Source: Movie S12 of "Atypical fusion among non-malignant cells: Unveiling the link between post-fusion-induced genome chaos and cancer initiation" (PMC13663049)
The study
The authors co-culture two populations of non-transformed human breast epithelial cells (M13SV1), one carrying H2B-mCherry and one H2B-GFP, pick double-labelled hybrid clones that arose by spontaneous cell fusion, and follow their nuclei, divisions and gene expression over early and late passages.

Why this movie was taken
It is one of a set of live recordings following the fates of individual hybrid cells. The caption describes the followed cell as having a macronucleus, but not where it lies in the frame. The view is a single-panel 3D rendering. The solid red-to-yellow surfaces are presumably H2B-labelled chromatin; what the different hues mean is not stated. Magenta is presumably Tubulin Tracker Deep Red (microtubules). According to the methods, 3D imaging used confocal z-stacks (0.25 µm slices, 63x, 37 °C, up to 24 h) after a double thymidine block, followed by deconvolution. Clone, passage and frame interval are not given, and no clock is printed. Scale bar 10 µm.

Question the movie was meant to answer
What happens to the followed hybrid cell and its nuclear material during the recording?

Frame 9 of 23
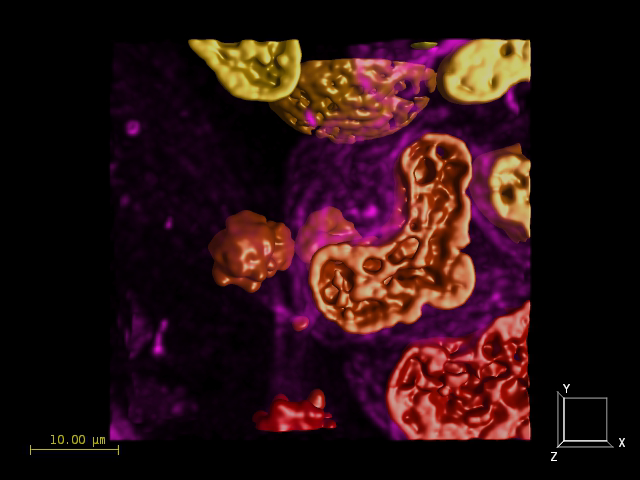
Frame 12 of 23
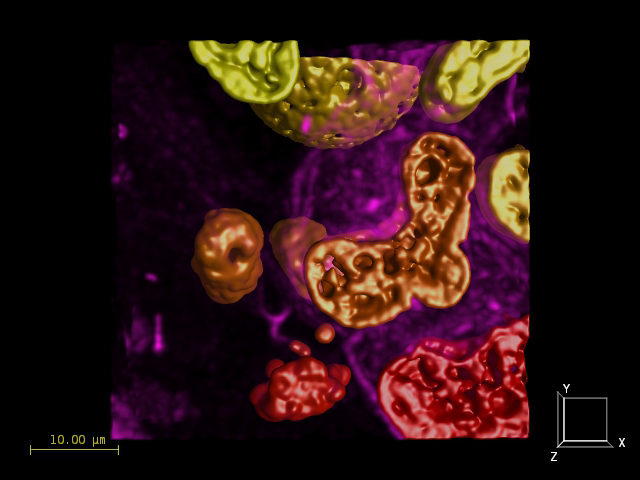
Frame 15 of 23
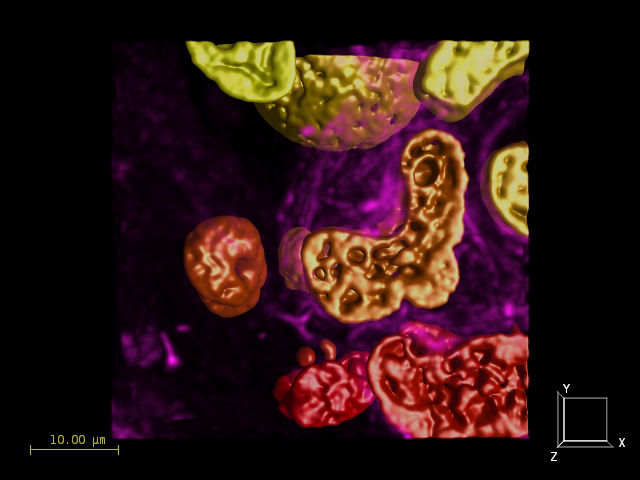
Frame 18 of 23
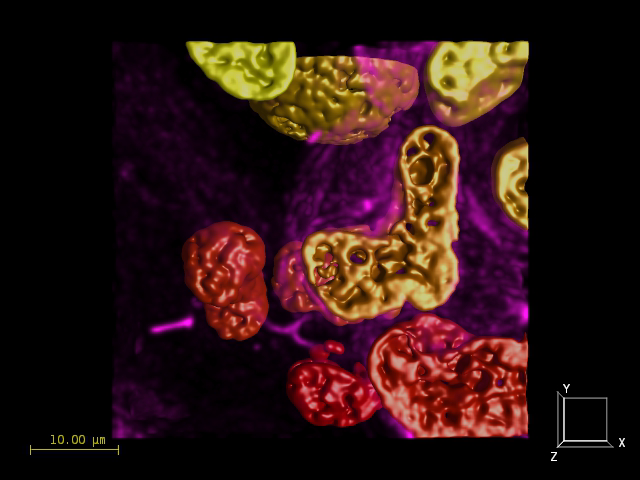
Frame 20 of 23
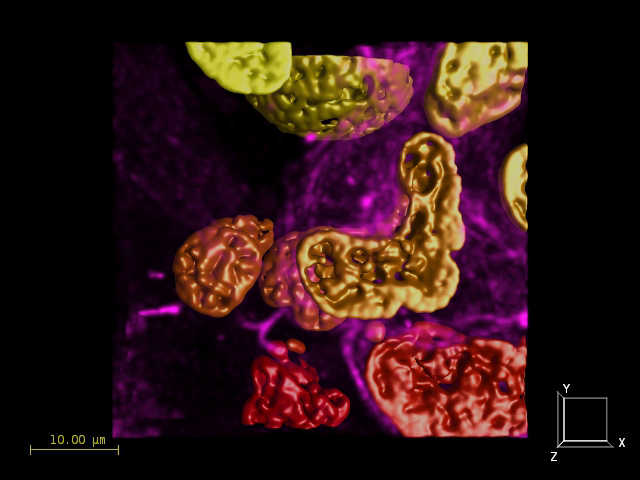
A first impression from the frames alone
The left and third sets separate, then spring back together and never part again, so the Y may mark one furrow instead of three. Seen: the centres of these two sets are about 15 µm apart in frame 8 and about 9 µm apart one step later, and the nuclei almost touch by frame 23. The lower set stays well away on the other side of the Y. Established: cytokinesis often fails in part after multipolar anaphase, leaving binucleate daughters. Inference: two spindle-midzone bundles, left-to-lower and third-to-lower, gathered by a single furrow would also form a Y, with its stem in the lower daughter and its two arms in one shared cell. The Y is therefore weaker evidence for a three-way cut than the notes suggest, and the recoil favours two cells from three poles, one of them binucleate. Distances are projected, so part of the recoil could be movement in depth.

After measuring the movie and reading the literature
Two of three daughter nuclei move back together
In one filmed hybrid breast cell the chromosomes split three ways and two of the three sets quickly moved back beside each other and stayed there; no cell boundary is visible, so whether they share one cell is untested.

What cannot be tested comes first. The file has no membrane or furrow marker, no raw depth data and no later mitosis, so whether the left (L) and third (T) nuclei share a cell is open. What follows rests on one dividing cell.

That cell sends its chromosomes to three places: L, T (partly behind a neighbour's macronucleus) and lower (B). L and T do part and return. Their projected centre distance falls from 13.9 µm at frame 8 to 8.0 at frame 9, then stays between about 7 and 10. Allowing for the hidden part of T keeps the fall. Their edges stay within 1.4 µm to frame 18 and touch or overlap in projection by the end.

Several measurements go against the stronger wording. After frame 9 there is no sustained approach of the centres; L nearly doubles in area instead. B returns too, more slowly: T–B falls from at least 21.8 to 12.4 µm. Recoil in a bipolar division was not measured, so the return may be ordinary.

A Y does not by itself prove three cuts; the first reader is right about that. PMC3071733 describes tripolar divisions in which two of three daughters fuse and stay linked to the bridge by two microtubule structures. But the idea that only two midzones existed, both leading to B, fits poorly. At frame 7 three chromatin pieces lie between L and T, and at frame 8 the brightest bundle runs from L towards T's side. The Y's junction lies further from the L–T axis at frame 10 than at frame 8 (9.0 against 6.1 µm), as an entering furrow could cause, yet it is back at 6.4 by frame 18. The strip between the Y's arms is no darker than nearby cytoplasm. I give a never-separated L+T cell about 40%, three cells 45%, and refusion after a cut 15%.

Among two other fate movies, neither shows this exact event; both show a related one. In S4 two sisters of a two-way division later merge; in S14 a small daughter forms beside a cell with three nuclei. The paper scores refusion and failed cytokinesis. Its main Fig 3 was not available to me.

This file is pixel-identical to MOESM5, captioned 'tripolar mitosis'. The caption about two multinucleated giant cells probably belongs elsewhere and supports nothing here.

Verdict: a real movement, partly re-described; cause and cell count untested; a kind of event already in print.

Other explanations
1. Three separate cells, L and T pressed together, perhaps by crowding near the macronucleate neighbour (about 45%). For: probable L–T midzone at f7–8; junction moving away from the L–T axis between f8 and f10; the same recording is also deposited as 'tripolar mitosis', which does not give the number of daughters. Against: no furrow between L and T is seen; the dim strip between the Y's arms at f10 (10–18 grey levels) is no darker than the cytoplasm to the left (6–15); the junction moves back to 6.4 µm by f18; the f8 bundle and the later Y may not be the same structure.
2. Three-way cut begun, then L and T refuse (about 15%). For: S4 shows sister refusion. Against: the return takes one interval and no later merging is visible.
3. Movement in depth makes up part of the fall. Cannot be excluded, but L itself shifts about 25 px sideways from f8 to f9, so it is not all depth.
4. Occlusion pulls T's visible centre left. Real, but a 20 px correction keeps the fall.

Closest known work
Nearest: PMC3071733 (opened), chrysotile-treated HK2 lung cancer cells with GFP-tubulin. Tripolar divisions gave three daughters that stayed apart or fused during cytokinesis; 'two of the three daughter cells were fused and linked to the intercellular bridge by two structures of microtubules'. Same: two microtubule arms into one shared cell. Differs: tumour cells, fibre treatment, outcome followed. Left as new: only the cell type (spontaneous fusion hybrids) and the timing of the return, in one cell.
PMC13325660 (opened): tripolar mitosis in MCF10A breast cells often gives polyploid progeny through cytokinesis failure during or after division. 
PMC6721694 (opened): daughter pairs of heat-stressed cancer cells fuse into polyploid cells. 
PMC2289843 (opened): chromosome segregation in tripolar mitoses; no recoil or midbody shape in the passages read.

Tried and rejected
Colour as a shared-object test: hue appears to follow vertical position (seen by eye, not tested) and T's colour is contaminated by magenta, so rejected. Tubulin profiles for a cleft between L and T: strip no darker than cytoplasm, inconclusive, with no positive control. Junction equidistance: expected under both readings once L and T are close. S12 caption as evidence for two cells: rejected because of the duplicate file. Recoil in the bipolar recording: not measured, so I cannot say whether L–T return is faster than normal.

